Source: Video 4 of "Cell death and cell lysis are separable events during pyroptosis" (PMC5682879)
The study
The authors trigger pyroptosis, a form of programmed cell death, in cultured mouse bone marrow-derived macrophages and follow single cells by time-lapse fluorescence microscopy. The trigger is RodTox (anthrax protective antigen plus LFn-PrgJ), which activates the NAIP2/NLRC4 inflammasome.

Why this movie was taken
It is the condition with RodTox plus 5 mM glycine, an anti-lytic reagent; a companion movie shows RodTox without added glycine. The cells followed are wild-type macrophages expressing tdTomato (red, cytosolic). Sytox Blue in the medium (blue) is a nucleic acid dye excluded from cells with an intact plasma membrane. Panels: top left, merged (DIC with tdTomato and Sytox Blue); top right, tdTomato; bottom left, Sytox Blue; bottom right is empty. Some frames carry the authors' text and arrows. The matching figure stills are 75 s apart; the movie's own frame interval is not certain. No clock or scale bar is visible in the frames checked.

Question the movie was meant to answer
With glycine present, how do the movement, shape, tdTomato signal and Sytox Blue staining of individual macrophages change over time after RodTox?

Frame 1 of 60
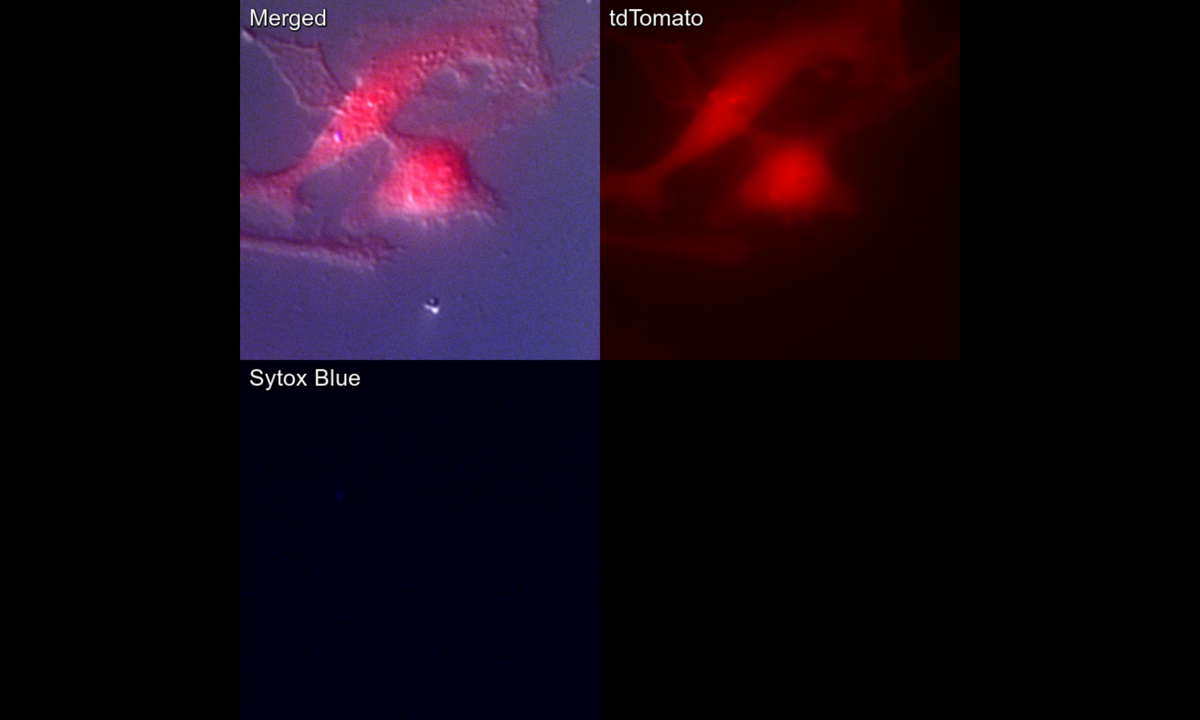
These are mouse bone marrow-derived macrophages, adherent, motile cells that also sense bacterial proteins in their cytosol. Protective antigen should deliver LFn-PrgJ through endosomes into that cytosol, where NAIP2 binds the PrgJ rod protein and NLRC4 assembles around it to activate caspase-1. From other work, caspase-1 cleaves gasdermin D, whose N-terminal fragments form plasma-membrane pores. These pass ions and small molecules, and water entry can then swell the cell until it lyses. Glycine does not block gasdermin pores but prevents the later rupture, probably by restraining NINJ1, so it may separate permeabilization from lysis. The two reporters test this: Sytox Blue should light nuclei once the membrane is breached, while cytosolic tdTomato, a much larger molecule, should drop sharply if the cell bursts.

At this point the macrophages still look alive and intact. One cell is stretched into a long body with a tapering process, and its neighbour is thicker around the centre, with a thin, spiky spread margin. Both retain tdTomato, brightest where the cell is probably deepest, and the thinner or dimmer cells around them hold it too. No nucleus stains with Sytox Blue; the single speck on the elongated cell is too small to be one and may be ingested or attached DNA-containing debris. Any inflammasome signalling already under way has not visibly opened the membrane.

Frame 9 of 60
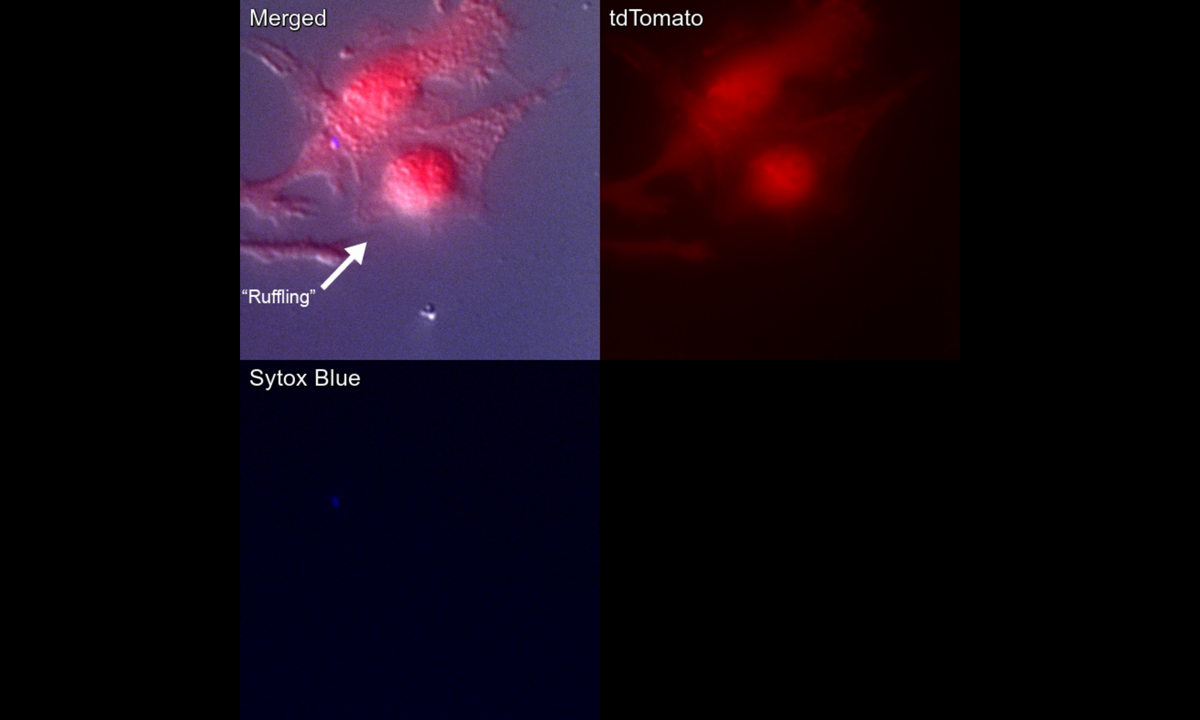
The macrophages are still actively moving their membranes and cortex, so they have not yet collapsed. The lower cell gradually gathers its thick centre into a compact dome, while its spiky edge thins to a faint skirt. The authors mark "ruffling" at this edge. The elongated neighbour also bunches its body into a rounder, rougher mass, with ridge-like folds near its base, and the thin cell sheet beside the dome narrows into a tapering process. Remodelling like this normally needs actin, myosin and ATP, so the cells are probably still energised. It may be ordinary motility or an early response to inflammasome signalling, and the frames cannot separate the two.

The membrane still excludes Sytox Blue: no nucleus stains, and the speck stays with the elongated cell. Both bodies retain tdTomato. Its slight dimming across several cells fits bleaching or a focus change better than lysis. Small gasdermin pores that pass only ions would go undetected here.

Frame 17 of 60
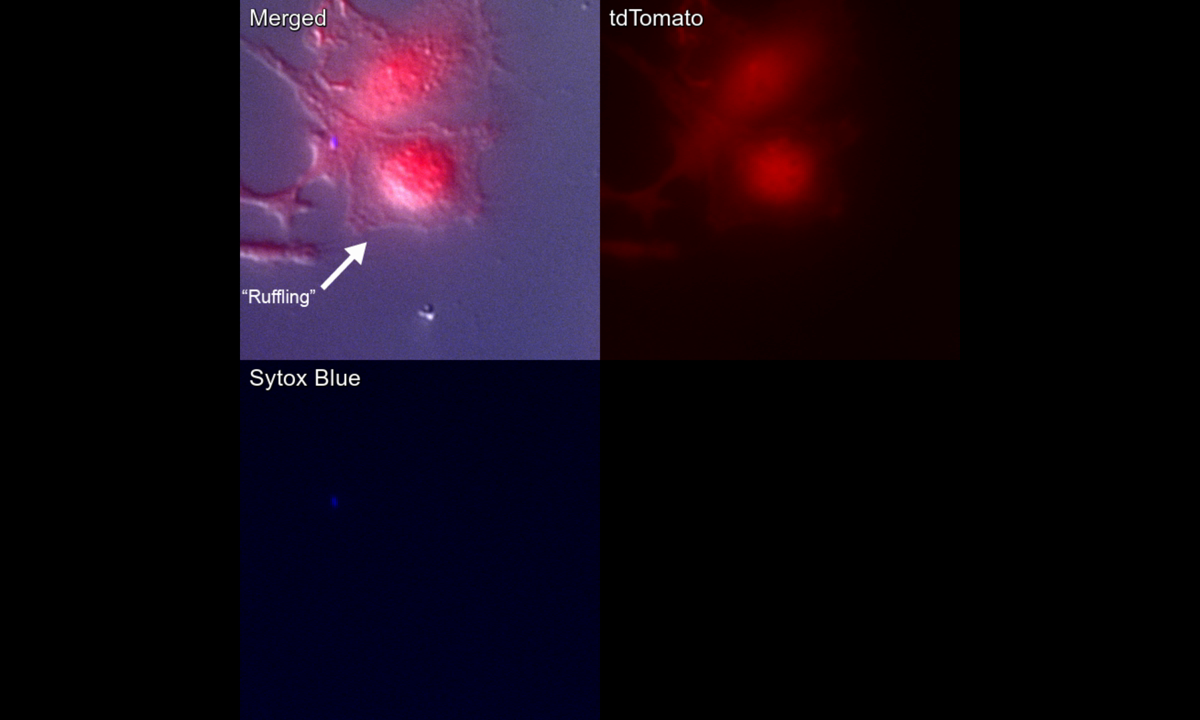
The lower macrophage is actively protruding and retracting, so its cytoskeleton still works. It first pulls in the long tapering process beside its dome, then pushes out a thin lamella at the marked edge, where the margin stands up as a crisp ridge. That is what a ruffle is: probably branched actin, driven by Rac and Arp2/3, lifting membrane that is not firmly attached. The lamella then draws back slightly, leaving inward-curving edges between corners, as expected when actomyosin tension pulls between adhesion sites. The earlier thinning of its skirt was therefore reversible, not the start of collapse.

The upper macrophage spreads its arm into a broad, thin sheet and its body flattens. Its dimmer tdTomato is probably due mainly to this thinning plus some bleaching, since tdTomato does not drop abruptly. The lower dome stays bright, and no nucleus takes up Sytox Blue. Both cells thus remain sealed to the dye, and the ruffling alone does not show whether caspase-1 is active.

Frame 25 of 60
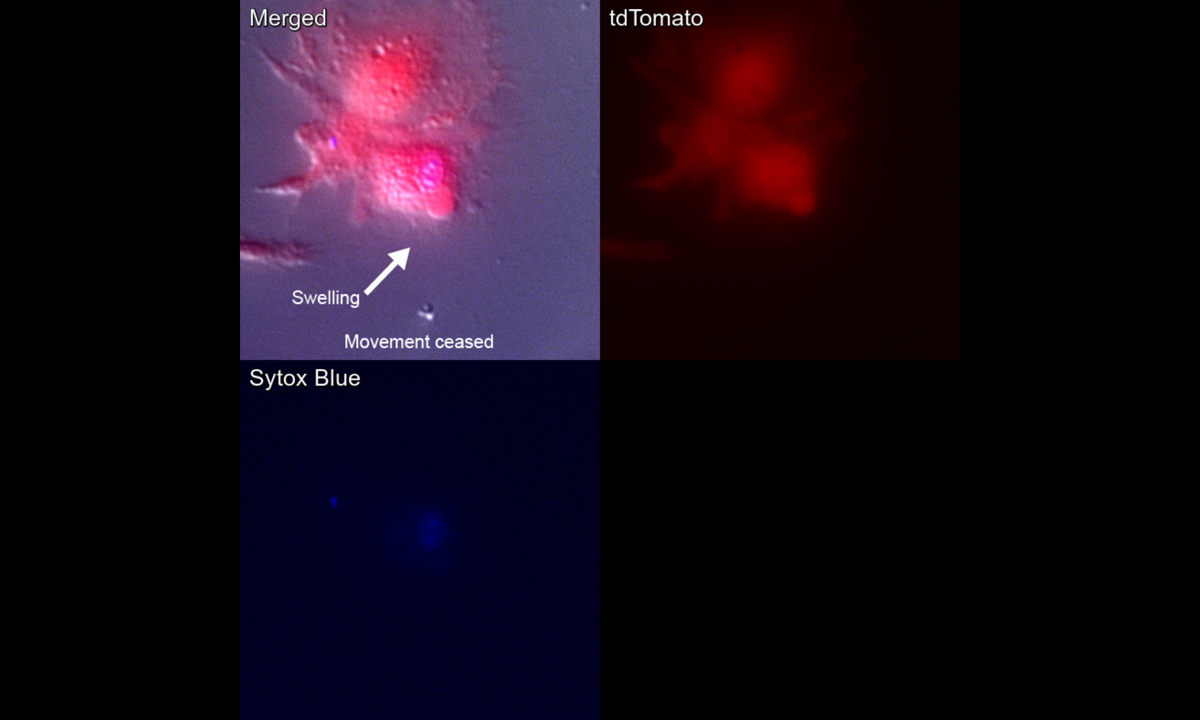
The lower macrophage has crossed into pyroptosis: its plasma membrane now admits a small dye but still holds back its cytosolic protein. Its ruffled margin fades, its edge stops moving, and its nucleus begins to take up Sytox Blue almost together, at frames 20 to 21, then stains steeply over the next few frames. This probably reports gasdermin D pores. Ion flux through them would upset calcium and ATP balance, which could explain why actin-driven movement stops so abruptly.

Visible swelling follows about four frames after the dye. A smooth, rounded bleb pushes out beside the nucleus, probably where water influx and pressure lift membrane off a weakened cortex. In other work on NLRC4-triggered macrophages, whole-cell swelling precedes dye entry (PMC6294780); an early, even swelling would be hard to see here. tdTomato fills the bleb and the body dims modestly, yet the cell's total tdTomato stays nearly constant, so protein is moving within the cell and little or none is escaping.

The upper macrophage still ruffles, spreads and withdraws its processes, and gathers round, clear vesicles in its body, perhaps macropinosomes closed off from its ruffles. Its nucleus excludes Sytox Blue, so permeabilization occurs cell by cell.

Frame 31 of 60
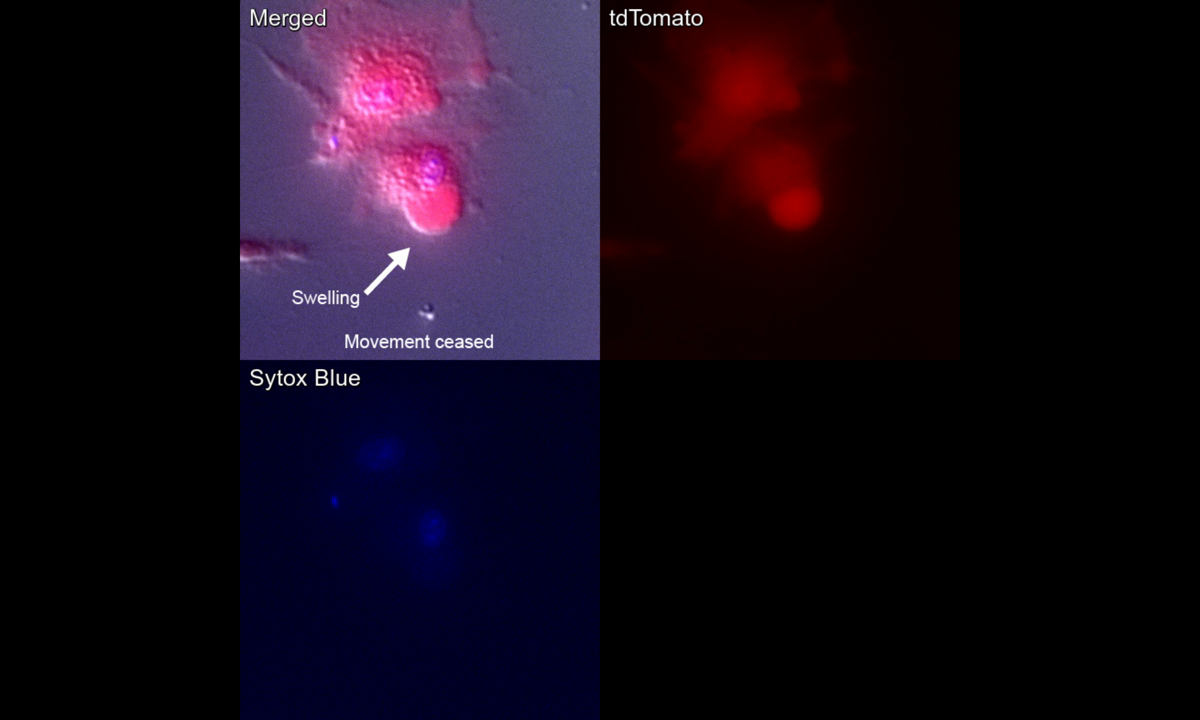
The lower macrophage keeps swelling without bursting. Its bleb enlarges quickly at first, then begins to slow as it rounds into a broad dome, as expected if water still enters while membrane tension or slowing ion exchange limits further growth. The bleb is smooth and rich in tdTomato while the body stays granular and dims. Because the cell's total tdTomato changes by no more than a few percent, the body's dimming is mainly redistribution: fluid cytosol has flowed into the bleb, probably leaving most organelles behind in the cytoskeletal mesh. Retention of tdTomato in so distended a bleb fits glycine blocking rupture, though this movie alone cannot prove it.

The upper macrophage now becomes permeable too. Just beforehand it is still motile, drawing in the process beyond the speck and spreading a broad, scalloped lamella on its other side. At frames 29 to 30 its nucleus takes up Sytox Blue, its vesicle-filled body turns coarsely granular, and by frame 31 a small tdTomato-filled bulge forms at its side, probably an early bleb. It follows its neighbour by about nine frames, which suggests that each cell crosses its own inflammasome threshold, perhaps reflecting differences in toxin delivery or NAIP2/NLRC4 levels.

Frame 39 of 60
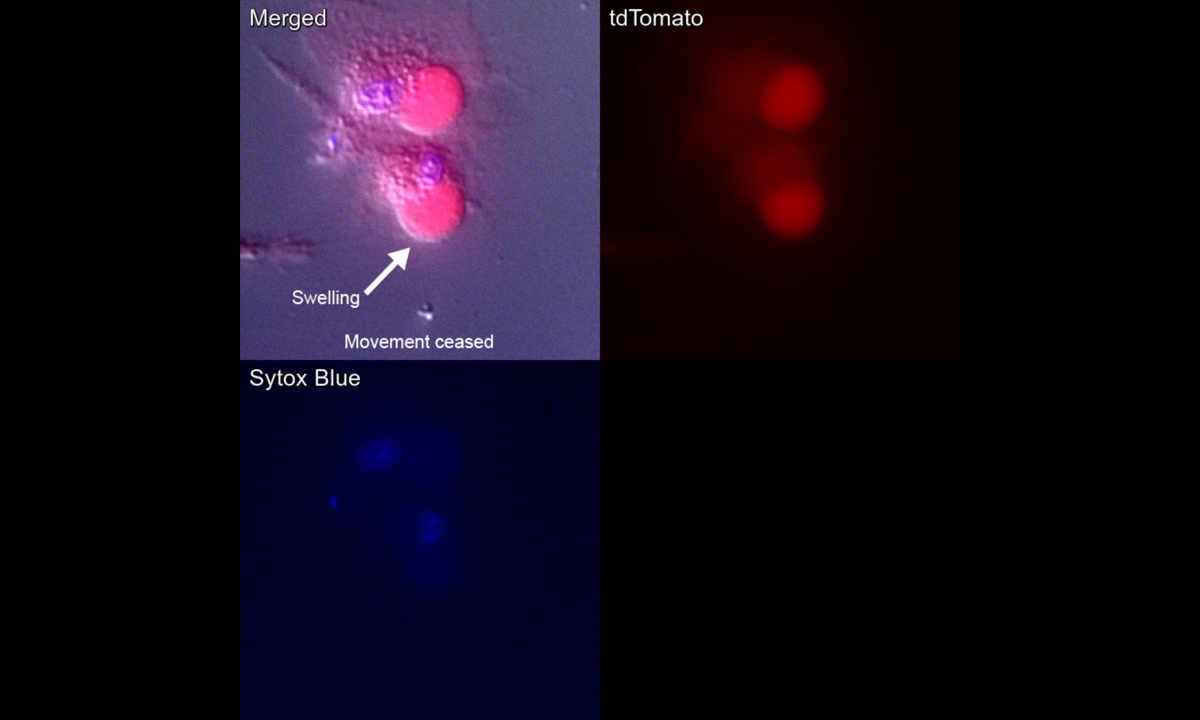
The upper macrophage now balloons just as its neighbour did, confirming that its small bulge was an early bleb. The bleb expands fast, draws level with the lower one at about frame 36 and is slightly wider by frame 39. The lower bleb also keeps growing, by about a sixth in diameter since frame 31, or roughly 60% in volume if it is near spherical. Both are decelerating, but neither has reached osmotic balance; water probably still enters against rising membrane tension.

As the upper bleb fills with tdTomato, the granular body and the thin sheet around it dim. This fits fluid cytosol draining into the bleb while organelles and nucleus stay behind in the cytoskeletal mesh, although the whole-cell signal also falls somewhat, so bleaching or slow leakage contributes. Neither bleb empties abruptly, so both cells stay permeable but unburst, as expected if glycine blocks rupture.

Sytox Blue strengthens in the upper nucleus and changes little in the lower one, where dye binding is nearing a plateau. A faint haze of dye also fills both blebs. These cells held just as much tdTomato before they became permeable and showed no such haze, so it is not tdTomato fluorescence spilling over; Sytox Blue is probably binding cytosolic RNA there. Neither body visibly resumes crawling or ruffling.

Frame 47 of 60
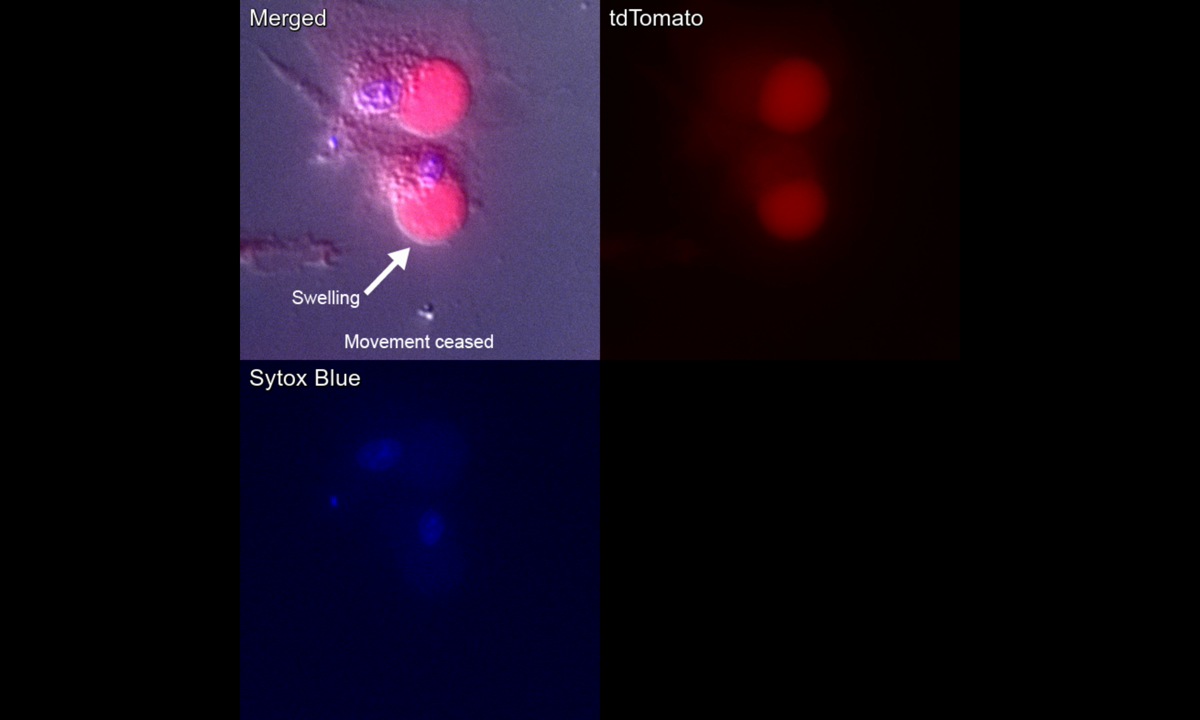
Both permeabilized macrophages keep taking on water, and neither bursts. The lower bleb widens by about 8% and the already larger upper one by about 12%, which for near-spherical blebs means roughly a quarter and two fifths more volume. Large trapped proteins probably still draw in water while small ions cross the gasdermin pores.

tdTomato brightness falls by about 15% in each bleb and further in the bodies, without the sudden emptying expected of rupture. The fluorescence summed over each bleb stays nearly constant, so dilution by incoming water, with some resupply from the draining body, accounts for much of the bleb's fading. Bleaching and slow leakage could add to it. Nuclear Sytox Blue rises only slightly, suggesting dye binding is close to its plateau; the lower nucleus also shrinks a little, perhaps as its chromatin condenses. Neither body resumes ruffling.

A third macrophage, at the edge of the field, meanwhile pushes a thin process toward them and spreads its ragged tip, with no visible Sytox Blue in the part seen. Glycine and toxin in the medium therefore do not by themselves halt movement; so far the arrest belongs to the cells that became permeable.

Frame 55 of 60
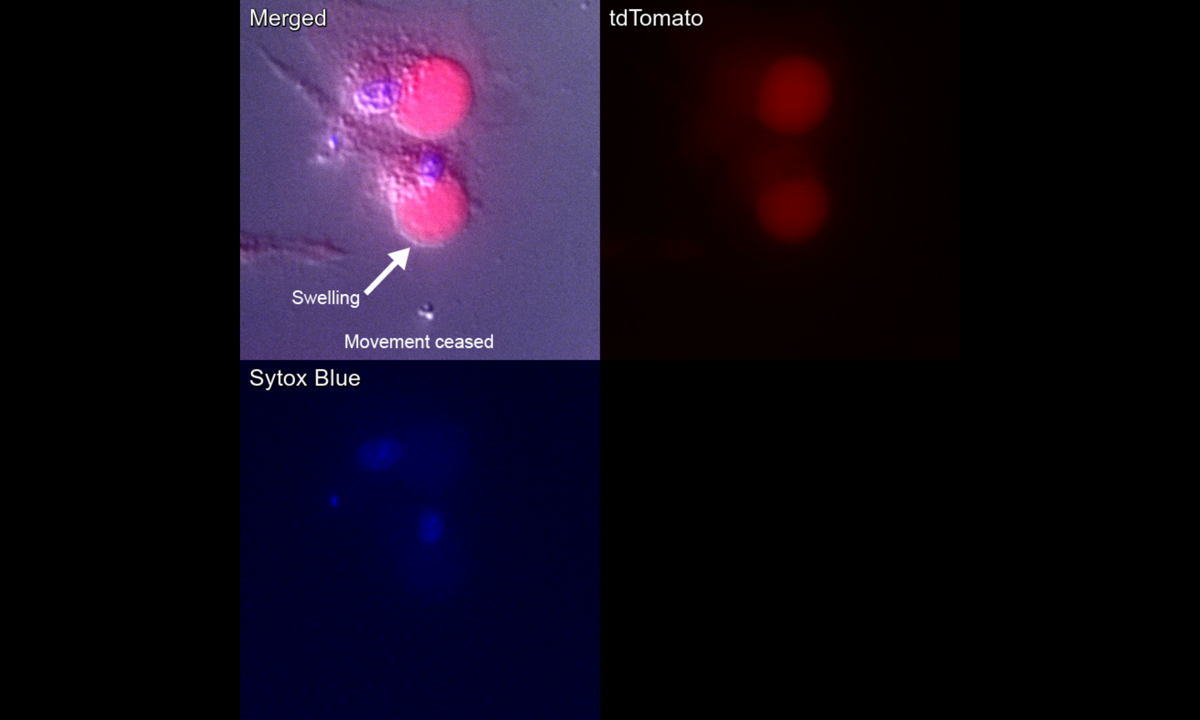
Both pyroptotic macrophages persist as permeable, swollen but unburst cells, now changing only slowly. Their blebs each gain about 5% in width, so water entry continues but has slowed, probably against membrane tension and slowing solute exchange. Nuclear Sytox Blue holds near its plateau, and neither body resumes movement.

tdTomato keeps fading in both blebs, but unequally: the lower one loses about a quarter of its brightness, twice the upper one's share. The two blebs swell by the same fraction and share the same illumination, so neither dilution nor bleaching readily explains the difference. The lower cell, which became permeable first, is therefore probably leaking protein slowly, possibly through gasdermin pores. The gradual decline in a still-rounded bleb argues against rupture, and the leak is far slower than the dye's entry.

The third macrophage now stops too. Its ragged, spread tip narrows into a slender process that reaches slightly further, then stays fixed from about frame 52. No Sytox Blue shows in the visible part, but its nucleus lies outside the field. It may have become permeable in its turn, or simply paused.

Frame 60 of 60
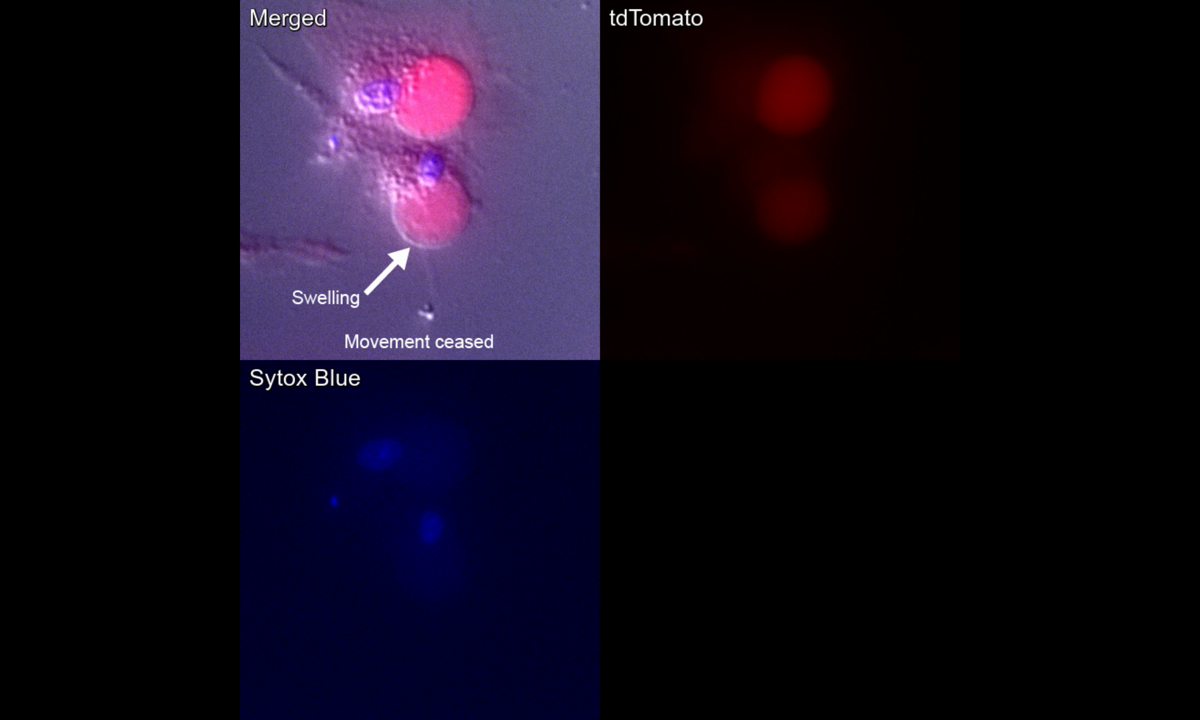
The lower macrophage now loses cytosolic protein at an accelerating rate. Its bleb gives up about a third of its tdTomato brightness in these five frames, the loss rising from roughly 5% to 12% per frame, while the upper bleb still fades by only about 2% per frame. Both cells share the same illumination, so bleaching cannot explain the difference, and almost no growth leaves little room for dilution. Leakage is the likely main cause in this cell, and its barrier to large molecules is worsening.

The bleb nonetheless stays round with a clear rim, so the membrane has not torn open wholesale. tdTomato, at about 54 kDa, could be escaping through more gasdermin pores, or through a small lesion that glycine has not fully prevented; the movie cannot tell which. In other work, glycine-treated pyroptotic cells do not stay intact indefinitely (PMC6459844). The cell that became permeable first is leaking first, consistent with accumulating damage, though two cells cannot establish that.

Nuclear Sytox Blue holds steady and neither body resumes movement; the third cell's process also stays still. The movie thus ends with glycine-treated cells permeable, immobile and swollen, but without visible rupture.

